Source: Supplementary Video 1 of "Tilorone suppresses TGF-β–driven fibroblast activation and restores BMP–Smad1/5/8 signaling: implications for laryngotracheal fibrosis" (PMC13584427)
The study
The authors grow MRC-5 cells, a human fetal lung fibroblast line, as a culture model for scarring of the larynx and trachea. They test how the profibrotic growth factor TGF-β and the small molecule drug tilorone, alone or together, affect the cells, including how they move.

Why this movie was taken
It is the control (no TGF-β, no tilorone) in a set of four random-migration movies. Live cells were sparsely seeded and filmed on a high-content imager with a 20× objective, one image every 20 min for 18 h at 37 °C. Single greyscale panel: nuclei stained with Hoechst 33342 appear bright; cell bodies are not labelled. Coloured squares and dotted trails are overlays, not stain; the caption does not explain them, but they probably mark nuclei tracked by hand and their paths. Printed labels give blocks of hours (such as 1–3 h and 16–18 h), not exact times. Playback is 3 frames per second. No scale bar is visible.

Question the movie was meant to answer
How do individual untreated fibroblasts move over 18 h, how far and how fast?

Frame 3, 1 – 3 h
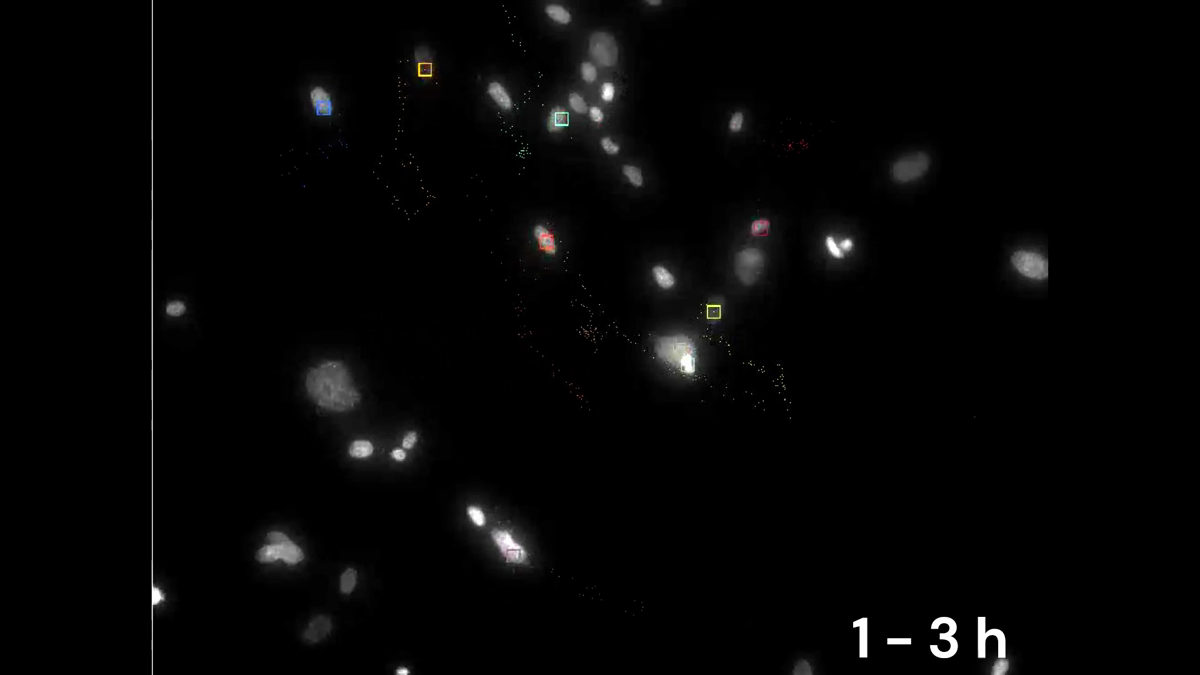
These are untreated MRC-5 lung fibroblasts, the baseline for asking how TGF-β and tilorone alter movement. Fibroblasts typically crawl by pushing out an actin-driven lamellipodium, gripping the substrate through integrin adhesions and pulling the rear in with myosin II. The nucleus is mechanically coupled to this cytoskeleton and gets carried along. Hoechst marks only DNA, so the protrusions are invisible and each nucleus stands in for its cell; nuclear shifts within a stationary cell could also register as small movements.

The population is sparse, with a loose group of neighbours and wide cell-free gaps, so many cells have room to wander with few contacts to stop or turn them. Most nuclei are smooth ovals, as expected of interphase fibroblasts. A few are much larger and dimmer, perhaps flattened in well-spread cells, polyploid or senescent, though defocus could contribute. Others are small and intensely bright, and one is a close pair of compact bodies; condensed DNA like this could mean mitosis or dying cells, and later frames may separate the two.

One frame cannot show speed. The dotted paths already extend far from several marked nuclei, so they probably include whole tracks drawn in advance, not distance already covered.

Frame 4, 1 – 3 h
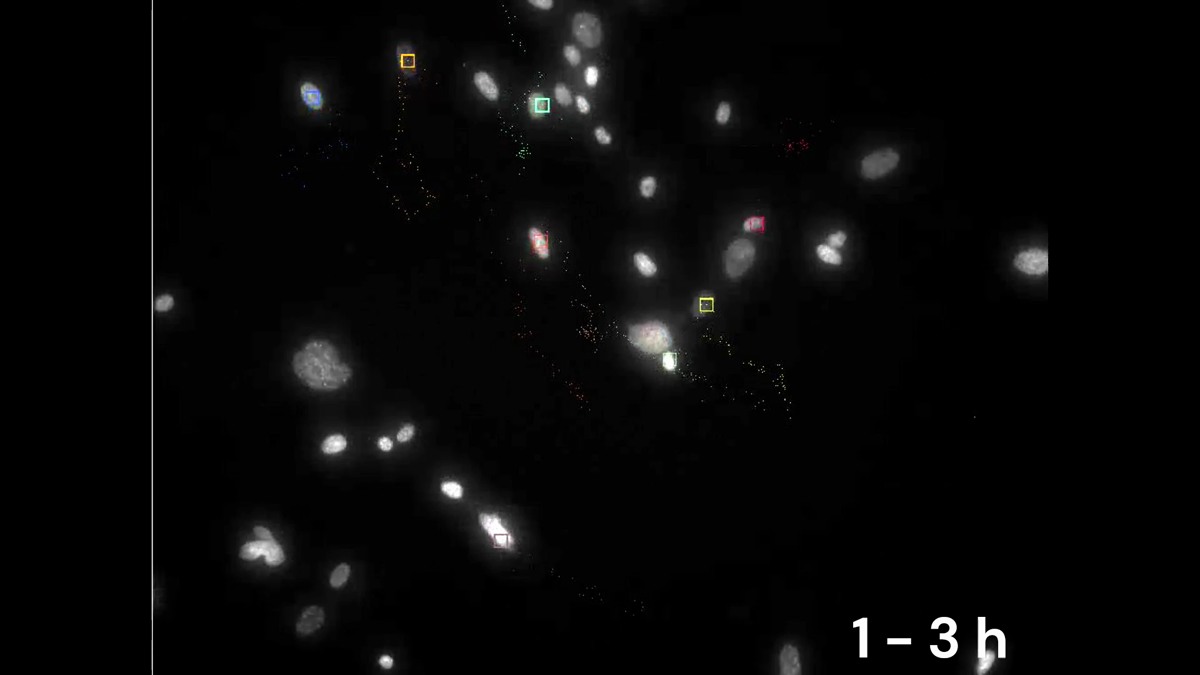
The fibroblasts are moving individually. Nearly all nuclei shift together toward the upper left, which sparse, separate cells are unlikely to do in concert; this is probably stage drift, and uncorrected tracks would overstate migration. Against that shared shift, one cell at the lower end of the upper cluster moves the opposite way, away from its neighbours into open space, while its nucleus becomes rounder. Several others outpace the shift, including the large-nucleus cell that pulls clear of its compact bright neighbour. The large rightmost nucleus and one tracked nucleus near the centre lag behind it. Such uncoordinated steps fit cells polarising independently, though the actin and adhesions driving them are unseen.

The bright close pair has become two dimmer, fuller ovals. This favours daughter nuclei decondensing after mitosis over dying cells, whose chromatin would usually stay compact. The large nuclei now look sharper yet remain large, so defocus does not explain their size.

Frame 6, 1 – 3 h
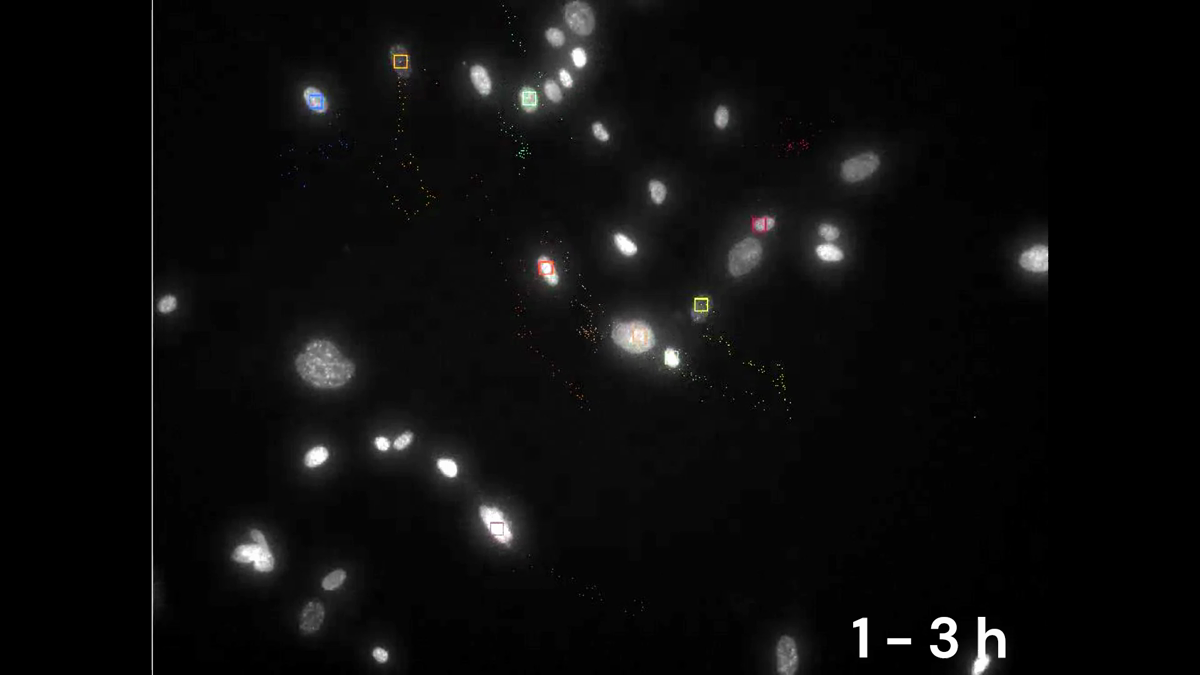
The fibroblasts are now stepping in different directions with no common shift, so the earlier drift was a brief jump and this interval is a cleaner view of their own motility. The tracked cell left of centre moves about one nuclear length down toward open space, while a neighbour to its right moves a similar distance the opposite way. Opposed steps by nearby cells argue against a shared directional cue, and suggest that each sets its own front, probably through local Rac-driven actin protrusion.

The large-nucleus cell keeps separating from its compact bright neighbour, which barely moves, so its direction persists. Another large nucleus at upper right also travels, whereas the largest one at left and the one at the right edge stay nearly still. Nuclear size alone therefore does not predict immobility, even if some of these cells are senescent.

Several small nuclei in the upper cluster advance together, while nuclei at its edge move less. Contact between neighbours could align them, but their unlabelled bodies leave this open.

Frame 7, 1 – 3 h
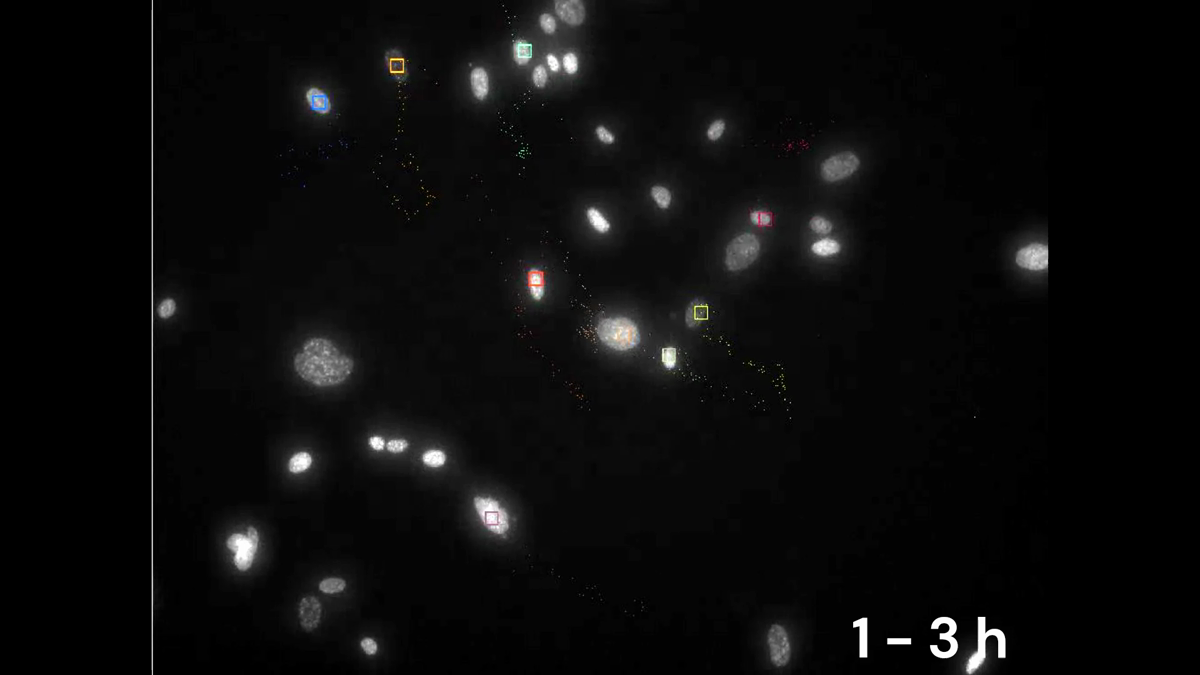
The fastest fibroblasts are taking long steps while others stay almost in place, so motility is uneven between cells. The tracked cell at the edge of the upper cluster advances nearly two nuclear lengths, overtaking neighbours that move much less. This weakens my earlier suggestion that contact might align this group.

Several cells keep their earlier headings: the one left of centre continues toward open space below, its neighbour goes more than a nuclear length the opposite way, and the large-nucleus cell keeps leaving its compact neighbour. Such persistence fits a stable front and rear, probably with Rac-driven protrusion ahead and RhoA–myosin contraction behind, though neither is labelled. The largest nucleus and the one at the right edge again barely move, so drift cannot explain these steps.

The lobed bright body at lower left becomes more compact. Overlapping nuclei rearranging or one nucleus deforming could explain this; the frames cannot separate them.

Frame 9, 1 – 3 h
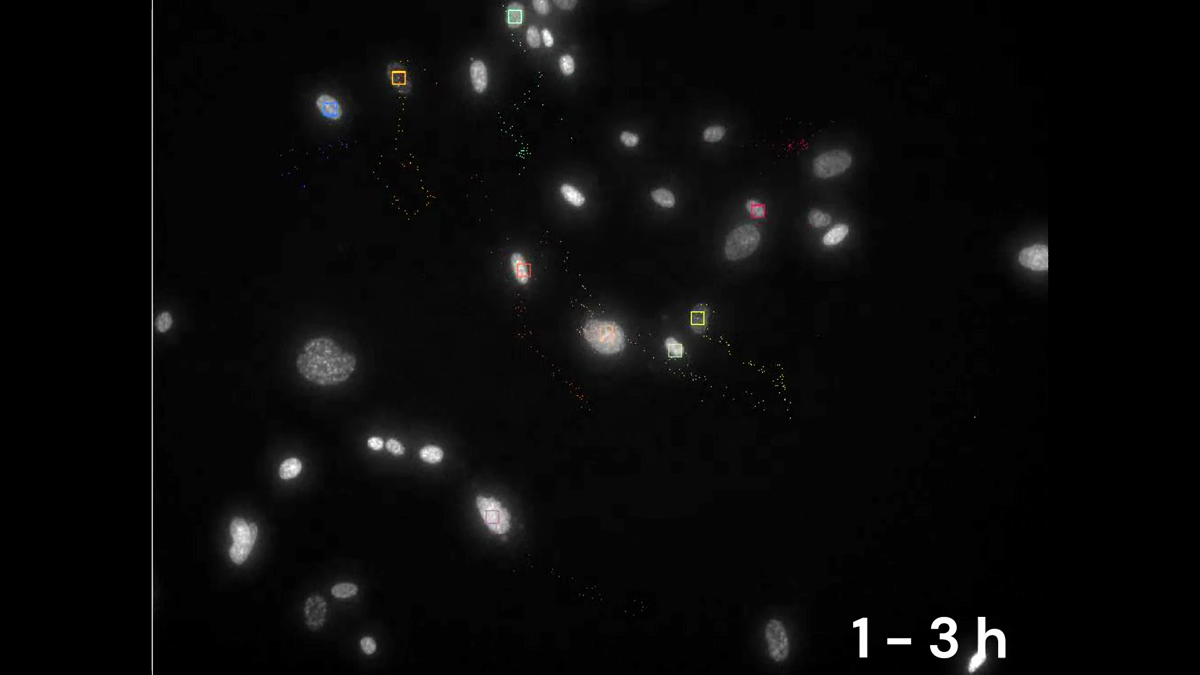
The fibroblasts keep migrating individually, and one now turns: the tracked cell left of centre, previously heading down into open space, steps back up and to the side as its nucleus tilts. Its neighbour above holds its course for about another nuclear length. Turning probably means the old lamellipodium collapsed and Rac activity built up elsewhere, though a nucleus pulled back within a stationary cell could look similar.

In the upper cluster, the leading tracked cell makes another long step and several neighbours now move the same way, while one stays behind. Shared heading is therefore plausible again, but the straggler and the unlabelled cell bodies leave contact guidance unproven.

The large-nucleus cell still draws away from its compact neighbour, whereas the largest nucleus and the one at the right edge barely move, arguing against drift.

The lobed body at lower left is now less intense, with textured chromatin in two adjoining lobes. This suggests a bilobed or two overlapping nuclei rather than a dying, condensed one.

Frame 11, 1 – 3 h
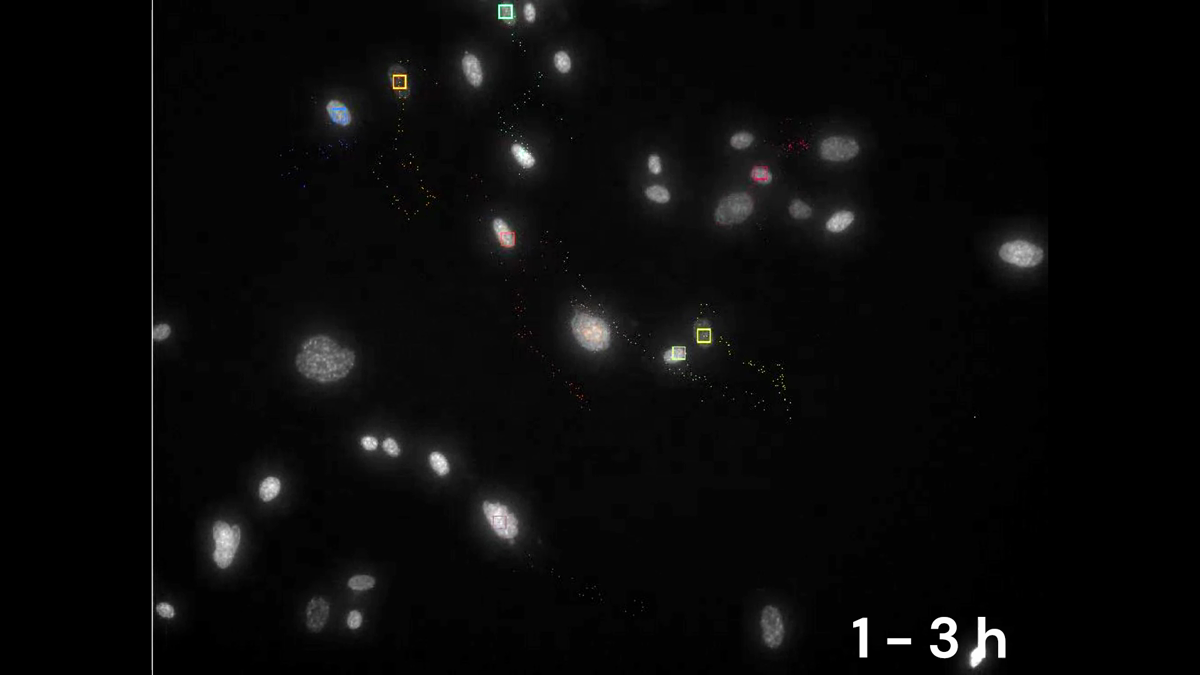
The fibroblasts keep crawling independently, and some now close on one another as others separate. In the upper middle, a small-nucleus cell turns and approaches an almost stationary neighbour, its nucleus rotating end-on to it, while the cell beside them moves the other way. Whether their unlabelled lamellipodia have touched is unknown. If so, contact inhibition of locomotion, known in fibroblasts, could make them repolarise next.

The bright cell above the centre is fastest, covering about two nuclear lengths in two even steps, and the tracked cell below it follows roughly the same heading. Persistent Rac-driven protrusion with rear contraction probably sustains this.

The right-edge cell, previously slow, moves inward, so its pause was not permanent, while the largest nucleus stays put. Members of the upper cluster have left the field. Its leading tracked cell probably left too, and the marker may now sit on a follower, which would corrupt that track. A new cell enters at lower left.

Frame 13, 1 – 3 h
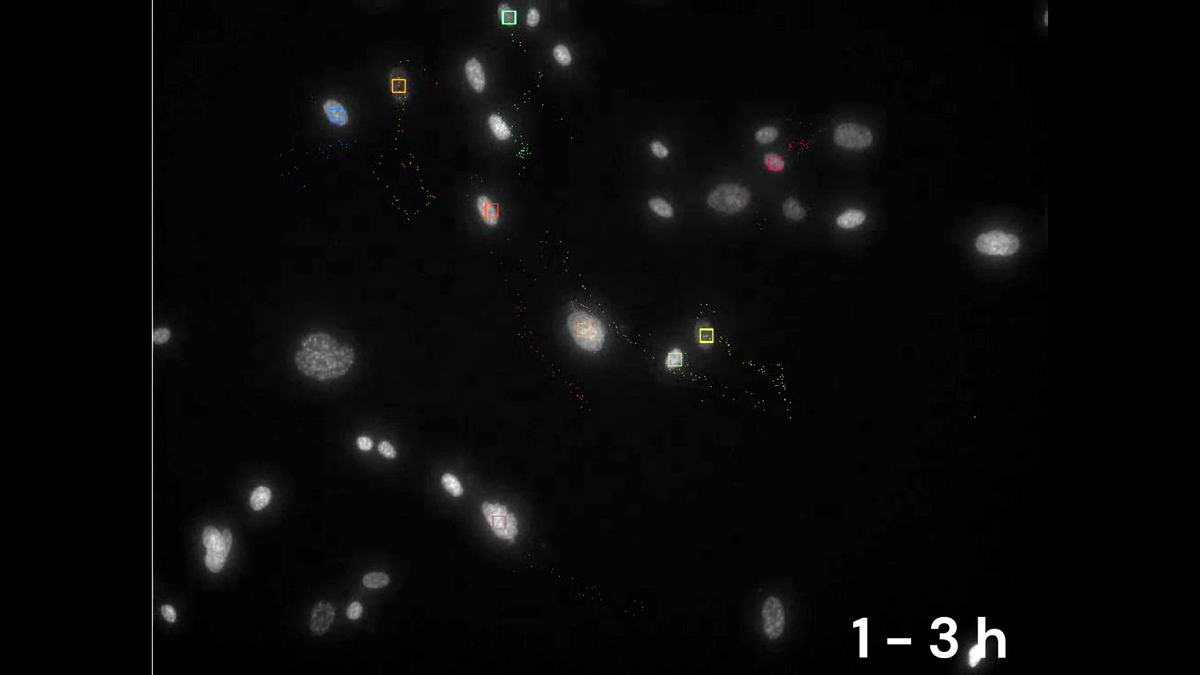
Two fibroblasts that had met in the upper middle are now backing away from each other, as expected if contact made them repolarise. The small-nucleus cell reverses its approach, its previously stationary neighbour moves the opposite way, and the distance between their nuclei roughly doubles. In contact inhibition of locomotion, the touching edges usually lose Rac-driven protrusion and gain RhoA–myosin contraction (PMC4761371). This encounter fits that pattern, but with unlabelled cell edges, a chance turn or nuclear rebound remains possible.

The bright cell above the centre again moves more than one nuclear length, and the tracked cell below keeps a nearly parallel course, so both stay polarised. This is one 20-min interval, so if a nucleus is 15–20 µm long, the leader travels about 1 µm/min, brisk for a fibroblast.

The right-edge cell continues inward, while the largest nucleus stays put. At lower left, the lobed nucleus opens a deeper cleft, compatible with bilobing or two nuclei sliding apart. The two probable daughters keep drawing apart, to about two lengths of the larger nucleus. One carries about two and a half times the Hoechst signal of the other, so if they are sisters, the chromosomes were shared unequally; two unrelated cells remain possible.

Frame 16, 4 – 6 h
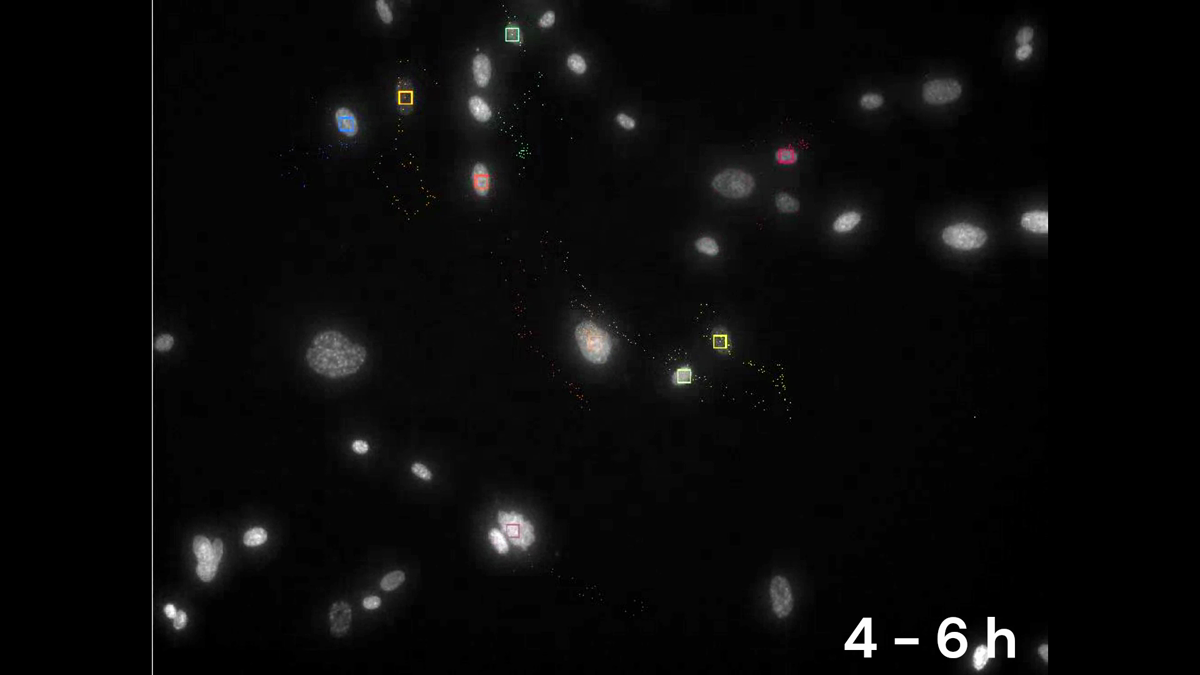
Neighbouring fibroblasts are now dispersing into open space. Below the largest nucleus, two small-nucleus cells that had lain side by side separate from about one nuclear length to three, almost all of it because one leaves while the other stays put; each evidently sets its own polarity. The two probable daughters, elsewhere, stay about two lengths apart, so their separation has stalled. The two upper-middle cells also keep moving apart at every step, which favours true repolarisation over a nuclear rebound, though their contact remains inferred.

At upper right, a small- and a large-nucleus cell travel side by side, the small one by over four of its own lengths in 40 min, while the tracked cell beside them barely moves. If a typical nucleus is 15–20 µm, that is about 2 µm/min, the fastest run so far. Fast, parallel paths suggest stable Rac-driven fronts, with or without contact.

Elsewhere a compact nucleus catches up with the large tracked nucleus and comes to lie against its flank, as the large nucleus's outline becomes more scalloped. Squeezing or cytoskeletal tension could be folding its lamina, but overlap or chromatin condensation is possible. The close pair at far lower left arose by a second cell entering, not by division.

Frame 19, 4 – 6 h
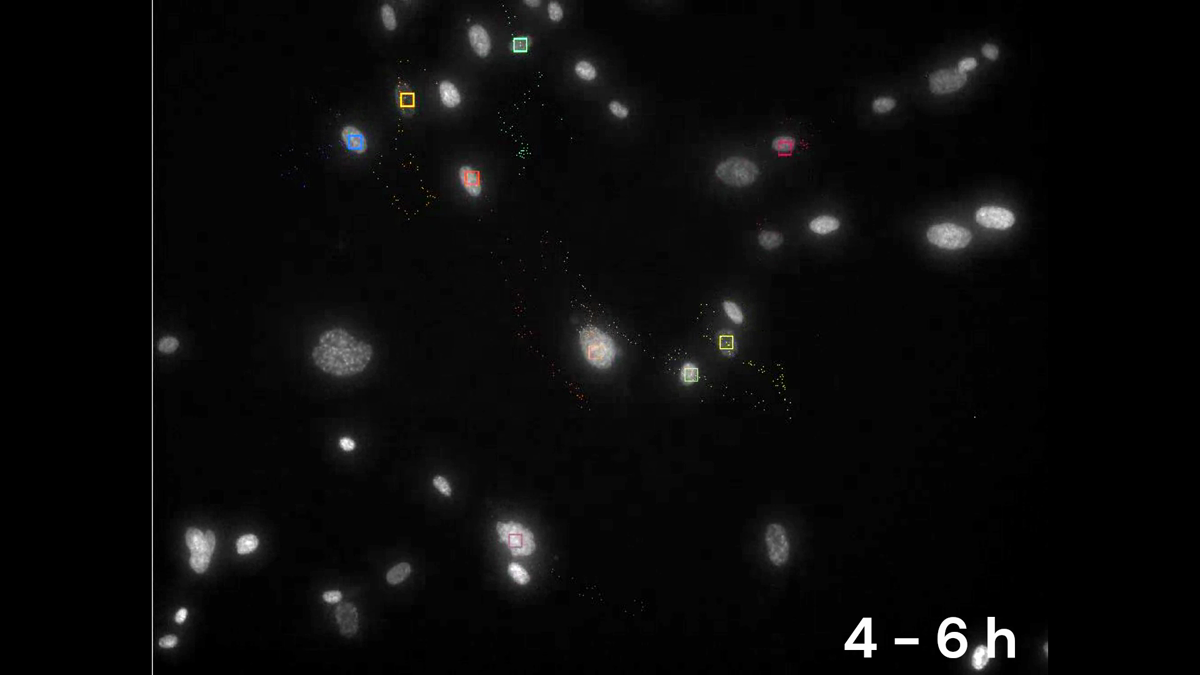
Encounters between fibroblasts are having different outcomes. The compact-nucleus cell slides round the large tracked nucleus and begins to leave, so contact did not stop it. The large nucleus stays scalloped after the two nuclei part, which weakens my suggestion that the neighbour was squeezing it. Persistent lamina folding or an intrinsically lobed nucleus fits better.

Another small-nucleus cell, just right of centre, travels nearly three nuclear lengths toward an almost stationary tracked cell. Most of that comes late, with its nucleus elongated along the path. This looks like a burst of motility, perhaps as adhesions at the rear release, rather than steady crawling. At upper right, one of two small-nucleus cells comes against a large nucleus, and a cell entering from the right edge draws up beside another.

The two small-nucleus cells below the largest nucleus now both move, in opposite directions, widening their gap to about five nuclear lengths, so the one that stayed still was only pausing. The two probable daughters stay about two lengths apart while each moves, the dimmer one by more than its own length. The upper cluster's column also breaks up as its members take different headings, arguing against stable contact-based alignment.

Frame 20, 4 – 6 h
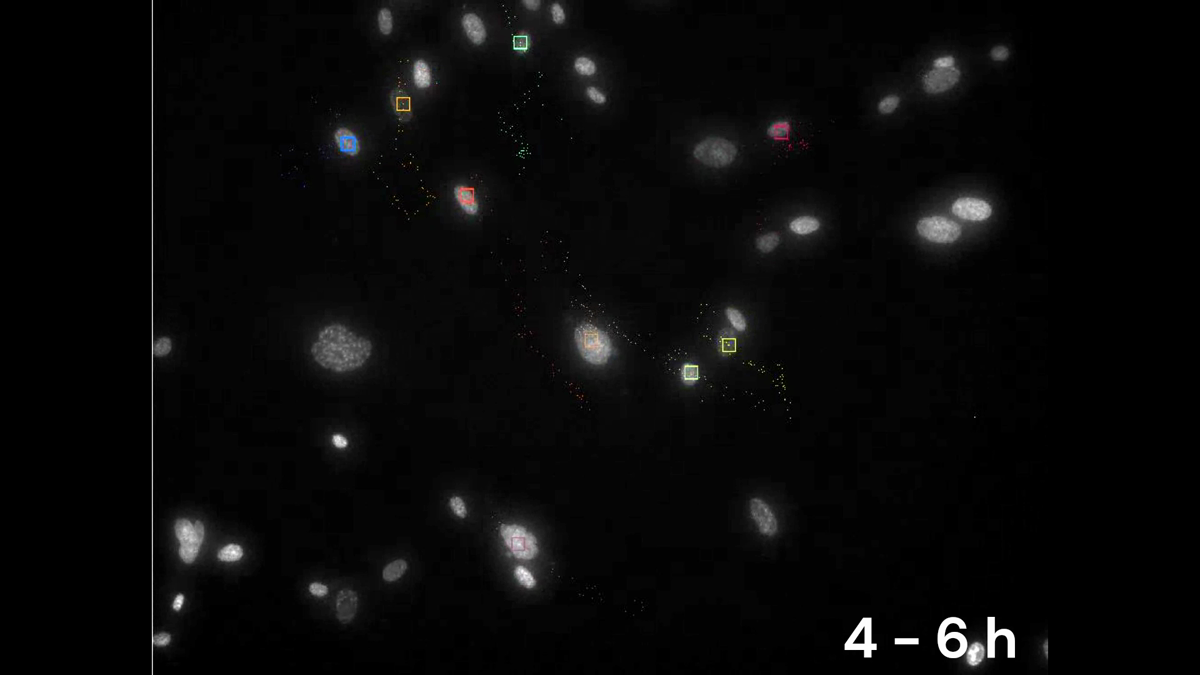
Fibroblasts are now meeting several neighbours, and contact slows some more than others. Just right of centre, the small-nucleus cell's burst has ended: after nearly three nuclear lengths it makes only a short step and its nucleus comes against the dim tracked one. A stop at contact could mean lost Rac-driven protrusion, or simply the end of a rear-release cycle. By contrast, the small-nucleus cell at upper right keeps sliding along the large nucleus's flank by more than its own length, perhaps passing over or under its neighbour, while its former companion moves away. The right-edge entrant also keeps closing on its neighbour until their nuclei nearly touch.

The brighter of the two probable daughters turns back toward the other, closing much of the gap, so any repulsion after division did not last. Below the largest nucleus, one of the separated small-nucleus cells moves another nuclear length from its nearly still former neighbour, toward the large tracked nucleus. There, the compact-nucleus cell I described as leaving has kept its spacing, so that departure stalled.

In the upper cluster, one untracked cell covers more than a nuclear length while tracked cells nearby step less, so the marked cells alone may not represent the population's speed.

